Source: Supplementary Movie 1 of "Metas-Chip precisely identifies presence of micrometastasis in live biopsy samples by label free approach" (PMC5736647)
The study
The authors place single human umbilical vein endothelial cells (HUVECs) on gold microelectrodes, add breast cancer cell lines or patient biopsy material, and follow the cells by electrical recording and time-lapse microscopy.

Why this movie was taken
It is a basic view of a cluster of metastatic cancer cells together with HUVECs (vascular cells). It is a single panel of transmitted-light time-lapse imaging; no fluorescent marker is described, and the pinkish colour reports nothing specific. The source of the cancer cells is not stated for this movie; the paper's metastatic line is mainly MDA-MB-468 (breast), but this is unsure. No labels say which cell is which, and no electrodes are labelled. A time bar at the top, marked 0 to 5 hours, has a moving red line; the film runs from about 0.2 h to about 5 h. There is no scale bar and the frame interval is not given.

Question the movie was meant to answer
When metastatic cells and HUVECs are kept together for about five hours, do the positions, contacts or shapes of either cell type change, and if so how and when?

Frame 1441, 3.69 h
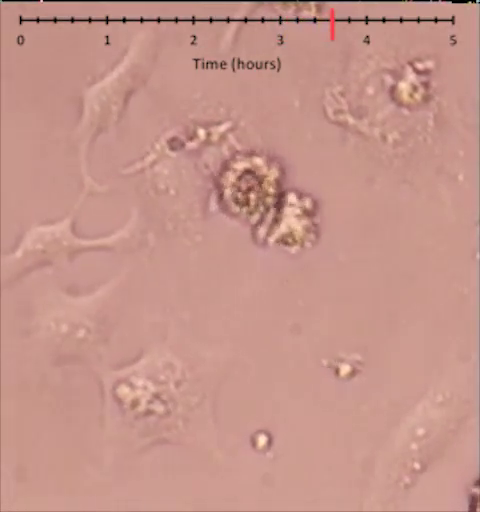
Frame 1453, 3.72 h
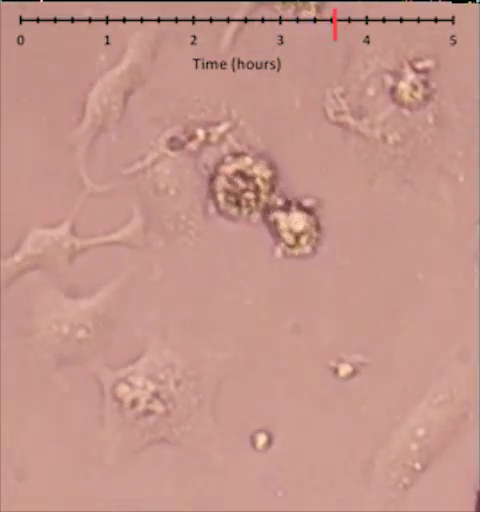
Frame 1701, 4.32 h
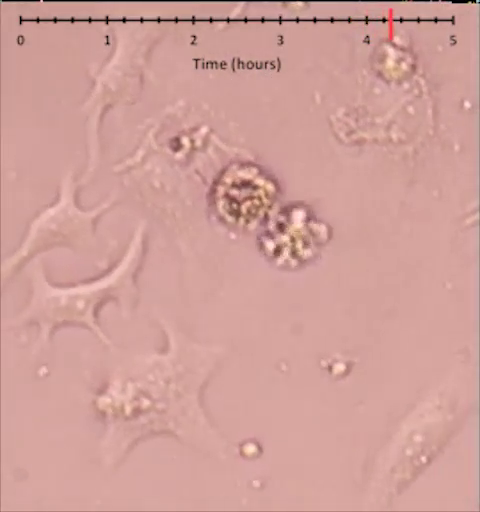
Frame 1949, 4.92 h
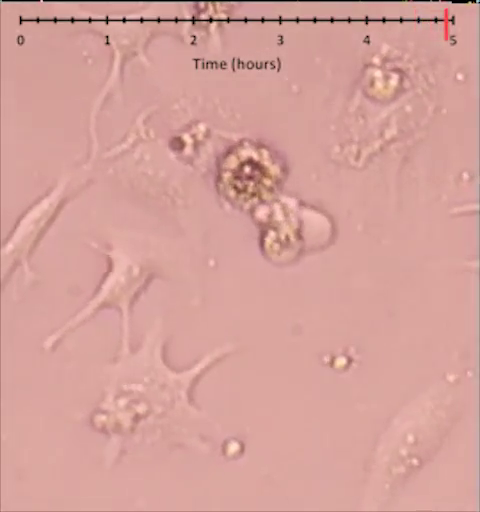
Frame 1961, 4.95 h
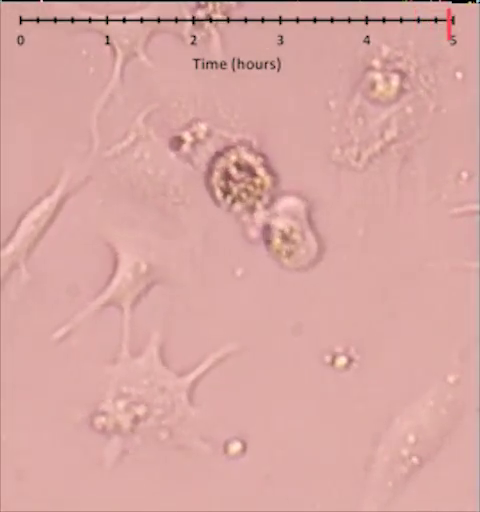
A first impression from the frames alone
A cell's new arm reaches the fragment that it left behind about three hours earlier. Seen: near frames 549-633 this cell loses its long process and the tip stays behind as a small refractile body. From about frame 1680 the cell becomes star-shaped, and from about 1738 to the end one of its arms points at that body and seems to end on or beside it (clearest near 1738-1849). Neither the notes nor the background explains this re-alignment. Inference: an invisible membrane tether may have survived and become visible under tension. The cell may also have re-extended along an old adhesion or matrix track, or met the body by chance. A surviving tether would overturn the notes' view that the shaft broke.

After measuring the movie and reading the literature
A shed cell fragment drifts onto a new arm
One cell snapped off the tip of a long arm, and about three hours later the wandering fragment moved back onto the edge of a new arm and stayed there for roughly half an hour, but the arm did not grow out to fetch it and no leftover thread is visible.

What counts against a striking reading comes first. This is one lost tip, in one cell of one movie. Of five inward moves by the fragment, one ended at a visible arm; of three contraction episodes of the nearby cell edge, one accompanied an inward move. No membrane dye was used, so adhesion, pulling and continuity are untested.

A spread granular cell, probably a HUVEC but unlabelled, loses a long process early on. The loss is real and abrupt: the shaft stands 11-28 grey levels above its flanks at frame 569, and at 573 its first three quarters are at background, with the stub drawing into the tip over the next frames. The tip rounds up and is followed to the end, apart from a stretch under a caption. About 1,140 frames later, close to three hours on the time bar, it lies at the end of an arm.

The event runs the other way from the first description. Between 1641 and 1709 the future arm tip stays at x 219-223, while the fragment moves from x 267 to 244, reaching 227 at 1745. The arm appears because the thin margin on both sides draws in. Debris and a neighbouring cell barely move, so this is not drift. The two lie together from about 1721 to 1897, then the arm fades and the fragment moves off. The arm may pass beneath the body rather than touch it.

A surviving tether is not supported. No strand remains above background after the break, and the fragment moves in and out repeatedly, at similar speeds, with no arm visible. A nanotube below resolution is not excluded. The new tip lies about 50 px from the old one, which argues against an old track.

I first thought the contracting lamella carried the fragment in. The test did not bear this out: the right edge shows no overall correlation with the fragment's distance (r 0.07), the bottom edge a moderate one (r 0.55), and the late signs disagree. The last move is, however, the longest (49 px against 9-15) and begins with the tip over 40 px away, so chance, a fine link or the fragment's own activity all remain.

The nearest paper opened reviews membrane bodies left when retraction fibres break (PMC7617726); return to the parent is what it lacks in the passages read. The source paper cites this movie only for retraction and blebbing; Figs 1, 2, 3 and 6 and both supplement files, searched by keyword, show nothing of it. Five other movies, coarsely viewed, gave no repeat. It is a single, mostly ordinary event.

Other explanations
1. Carriage by the contracting lamella (about 0.25). For: late overlap in time. Against: 2 of 3 contraction episodes did not draw the fragment in, and the correlation is mixed.
2. A new short-range link, such as a filopodium, thin lamella or the fragment's own protrusion (about 0.3). For: approach starts before visible contact; cell-facing projections on the fragment at 725-773 and near 1333-1345. Against: no strand seen across the gap at 1661-1693.
3. Wandering and chance meeting (about 0.35). For: 5 inward moves, 4 of them without an arm, at similar speed; about five arms, so if 15 degrees either side counts, about 40% of directions would score as pointing at the fragment (my arithmetic, not a measured null). Against: the last move is about three times longer than the earlier ones (49 px against 9-15).
4. Membrane tether surviving since the break (about 0.05). Against: no ridge in 577-633 where the shaft had read 11-28; in-and-out wandering. The test excludes a visible shaft, not a nanotube.
5. Regrowth along the old track (about 0.05). Against: new tip (about x 222, y 455) is about 50 px from the old (about x 228, y 403), and it does not advance.
Rivals 1-3 are versions of the plain account. Whether the arm touches the body or only passes beneath it cannot be told: at 1777-1849 its tip runs just below the body.

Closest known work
Nearest opened: PMC7617726 (passages read), review of migrasomes and retractosomes. Same: membrane bodies left behind when retraction fibres break, released or taken up by recipient cells. Differs: thin fibres and 50-250 nm retractosomes or migrasomes, not a whole process tip; no return to the parent in the passages read. What is left as new: one example of a parent cell later lying in apparent contact with its own shed tip.
PMC2518865 (passages read): particles on filopodia and retraction fibres move toward the cell body at about the rate of actin retrograde flow. Differs: viruses on HeLa cells, not a self-derived fragment; such carriage is not shown here.
PMC12540046 (passages read): blebbisomes, nucleus-free motile bodies about 10 micrometres wide, untethered from the parent. Differs: arise by blebbing; no recapture in the passages read.
PMC10167995, PMC7255867 (search abstracts only): worm axons fuse with their own severed segment. Differs: neurons, injury, restored continuity.
No paper on an endothelial cell re-contacting its own tip was found in searches 15, 16, 23-25, 28-31 and 38.

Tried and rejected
Lamellar contraction as the established cause: tested and not upheld. Surviving visible shaft: rejected, with the intact shaft at 481-569 as positive control. Stage drift: rejected with debris and the lower-right cell. Regrowth on the old track: rejected by position. Outgrowth of the arm to the fragment: rejected by tip and fragment tracks.
Limits: local flow at the fragment was not measured beyond those two references. The arm-line ridge after 1757 is unreliable because the arm curves off the sampling line, so contact rests on contrast-enhanced frames. The kymograph across 1093-1240 is unusable. Weak arc edges before about 1660 make the arc tracks less certain (contrast 3-8 grey levels at 1649-1673). Shift tests use overlapping windows and only 60 shifts. The arm-direction null was not run on other cells, since only one tip loss is followed. No scale bar, so no absolute speed. That the cell is a HUVEC is inferred.

